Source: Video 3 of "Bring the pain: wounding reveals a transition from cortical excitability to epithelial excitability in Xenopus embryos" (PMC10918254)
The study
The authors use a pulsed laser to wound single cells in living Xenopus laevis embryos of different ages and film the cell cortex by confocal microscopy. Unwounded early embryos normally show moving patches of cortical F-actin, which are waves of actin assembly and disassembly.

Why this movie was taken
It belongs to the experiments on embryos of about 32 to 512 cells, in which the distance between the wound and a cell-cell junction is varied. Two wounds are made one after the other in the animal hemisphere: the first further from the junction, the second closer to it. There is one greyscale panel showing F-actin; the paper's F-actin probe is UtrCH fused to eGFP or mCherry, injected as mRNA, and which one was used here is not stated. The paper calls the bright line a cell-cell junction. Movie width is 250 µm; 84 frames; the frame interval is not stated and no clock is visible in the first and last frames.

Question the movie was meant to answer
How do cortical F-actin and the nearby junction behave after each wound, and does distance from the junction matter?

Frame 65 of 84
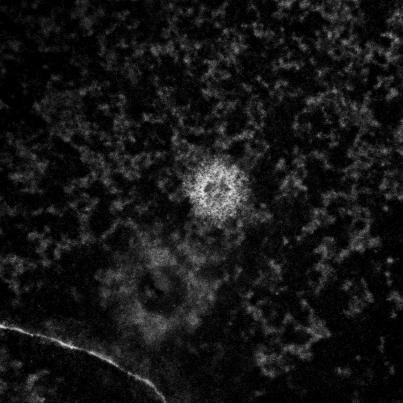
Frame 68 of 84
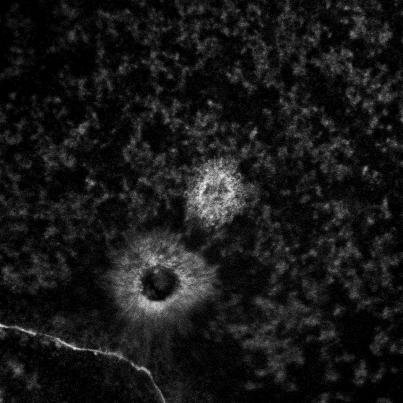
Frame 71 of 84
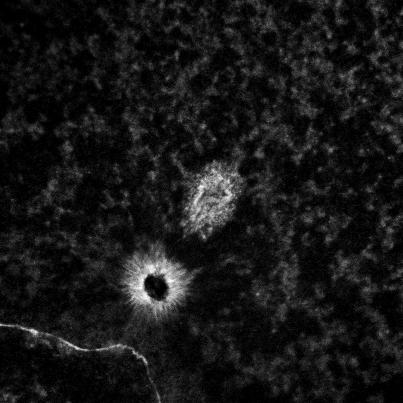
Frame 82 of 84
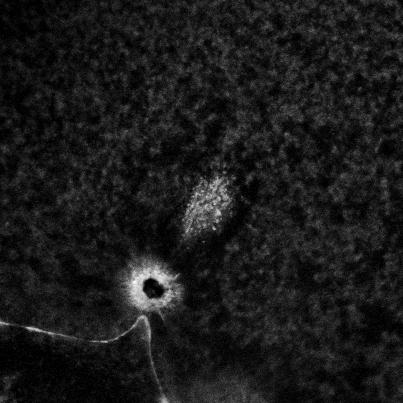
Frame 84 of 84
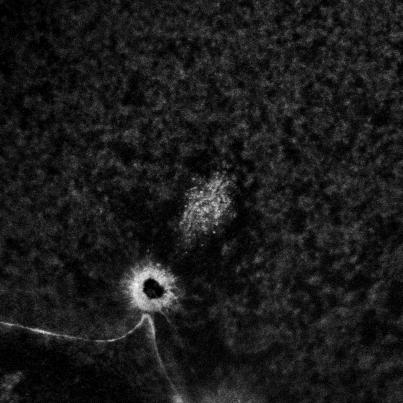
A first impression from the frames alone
A healed wound patch is towed and stretched toward a new wound as one coherent body. The frames show the round first-wound disc moving toward the second wound, lengthening along the line joining them and narrowing across it. Its inner rim becomes an elongated, angular outline and its texture aligns along the same axis. The surrounding patchy cortex keeps turning over, yet the disc stays recognisable for the whole episode. The inference is that a healed site remains a long-lived, connected inclusion that works as an internal strain marker, and that one wound can mechanically load an earlier one. The background describes wound-junction distance, not wound-wound coupling. Directional actin turnover could account for part of the reshaping.

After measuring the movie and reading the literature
New wound drags and stretches a healed wound
In one frog embryo cell filmed through two wounds, the actin-rich patch left by the healed first wound was carried toward the second wound and stretched, while the cortex around it also flowed that way.

This is one event, and the decisive experiments (bleached marks, myosin inhibition, a second wound pair) cannot be run on it. Within that limit the observation holds.

A wounded frog blastomere closes its hole with a contractile ring and leaves an F-actin-rich disc. Here a second wound is made near such a disc. The disc is round until then (aspect ratio at most 1.12), lengthens to 1.64 by frame 72 as ring 2 closes, and ends near 1.7, pointing at wound 2. Its near edge moves about 14 µm and its far edge about 9 µm (legend scale).

Is it pulled, or does biased turnover merely redraw it? The disc's own texture served as natural marks. It stretched 1.45-1.61-fold along the joining line in 4 of 4 patch sizes, and its near part moved 15.4 µm while its far part moved 4.5 µm. A synthetic stretch was recovered accurately; a fixed texture under a moving envelope gave neither shift nor lengthening. In 5 of 5 earlier windows, strain in the same disc was nearly isotropic. Material motion is therefore the better reading, although growth of new oriented actin was not simulated.

The surroundings move too. At the same distance, 7 of 7 disc-free patches moved 5.1-13.0 µm inward, against -2.1 to +1.9 µm before wound 2; the disc moved 6.0 µm. It is thus one part of a general inflow.

Three results limit the first reading. The turnover-only synthetic gave false narrowing of 0.87, more than the texture showed, so narrowing of the outline is probably mostly actin loss at the flanks. Whether the disc is stiffer or softer than its neighbours is unknown, because wave-filled cortex gives strain ratios of 1.10-2.17 even before wound 2. And 'one coherent body' is too strong, given the steep gradient inside it. No actin bridge is seen between the wounds.

The source paper is the nearest work. Its Figure 3A shows the oval first wound and its Figure 3B kymograph shows the texture slanting toward wound 2, but the passages read never mention it. Its view that actin patches are crosslinked into the cortex predicts it. What remains new is the measurement and its controls. The 2001 oocyte paper could not be read.

Movie 2 is no repeat: it is the same recording, ending before wound 2, and its captioned width conflicts with Movie 3's, so micrometre values are provisional. This is a modest addition: known flow acting on a convenient marker.

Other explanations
1. Directional actin turnover alone: about 7% as main cause of motion and lengthening. Texture moves, and the turnover-only synthetic gave no shift or lengthening. That synthetic did not include newly grown, oriented texture, and only bleached marks would exclude this. For the outline's narrowing, turnover is the likelier cause (about 75%).
2. Stage drift or tilt: about 2%. Median far drift was 0.6 µm in x and y over frames 67-73, and uniform drift cannot give a near-to-far gradient.
3. Relaxation of a lone healing disc: about 5%. Its earlier strain was nearly isotropic in 5 of 5 windows. It may add to late spreading. No lone disc of matching late age was filmed.
4. A mechanically special disc, or a dedicated wound-wound cable: about 6%. No F-actin bridge is visible; the gap is dark. Less inward motion beyond the disc (about 2-3 µm at 75-115 µm, 60-90 degrees) might suggest shielding, but disc-free sectors at 90-150 degrees are also low (2.4-3.6 µm at 95-115 µm), so this is not diagnostic. Stiffness was not testable, as neighbour strain is too noisy.

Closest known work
NEAREST OPENED: PMC10918254 (source). Same: this very event is visible in Figure 3A and 3B; flow of frozen actin waves to wounds and pulling of a junction are reported. New here: the statement, and measurement with before-wound controls, that the healed disc's texture is carried and stretched toward wound 2.
PMC9497110 (opened, passages only): review of cell wound repair. Same: cortical flow of actin to wounds, and a remodelling phase that clears ring remnants. Differs: no deformation of one wound by another in the passages found.
PMC10709429 (abstract only): cytokinetic ring in C. elegans; obstructing ring-directed cortical flow gives asymmetric closure. Differs: no wound.
PMC6063732 (abstract only): flow and compression of cortex in the C. elegans cytokinetic ring. Differs: no wound.
Mandato and Bement 2001: not read. A guessed id, PMC2150762, was not in the open collection. Known only through the source paper, as showing cortex pulled toward oocyte wounds; it may contain paired wounds.

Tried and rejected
Withdrawn: that neighbouring cortex stretches as much as, or more than, the disc. In a check only two of the seven better-tracked disc-free patches had higher ratios (1.91, 1.73) than the disc sector's 1.37; the other five had 1.08-1.35. A check then showed that tracking noise in unwounded cortex is as large (ratios 1.10-2.17).
Rejected: material narrowing of the disc, since a turnover-only synthetic gave more apparent narrowing than was measured. Shielding behind the disc, since disc-free sectors are similarly quiet. Movie 2 as a repeat (same recording).
Integer-pixel block matching had noise of a few µm, up to about 8 µm in some bins, over 12 pre-wound frames, so it is used only for rough comparison.
Speeds are not given: the frame interval is unstated, and the Figure 2 and 3 clocks compared by eye fit poorly for the shared recording.
Searches for paired wounds or wound-wound coupling in one cell found none, but key oocyte papers were not retrievable.

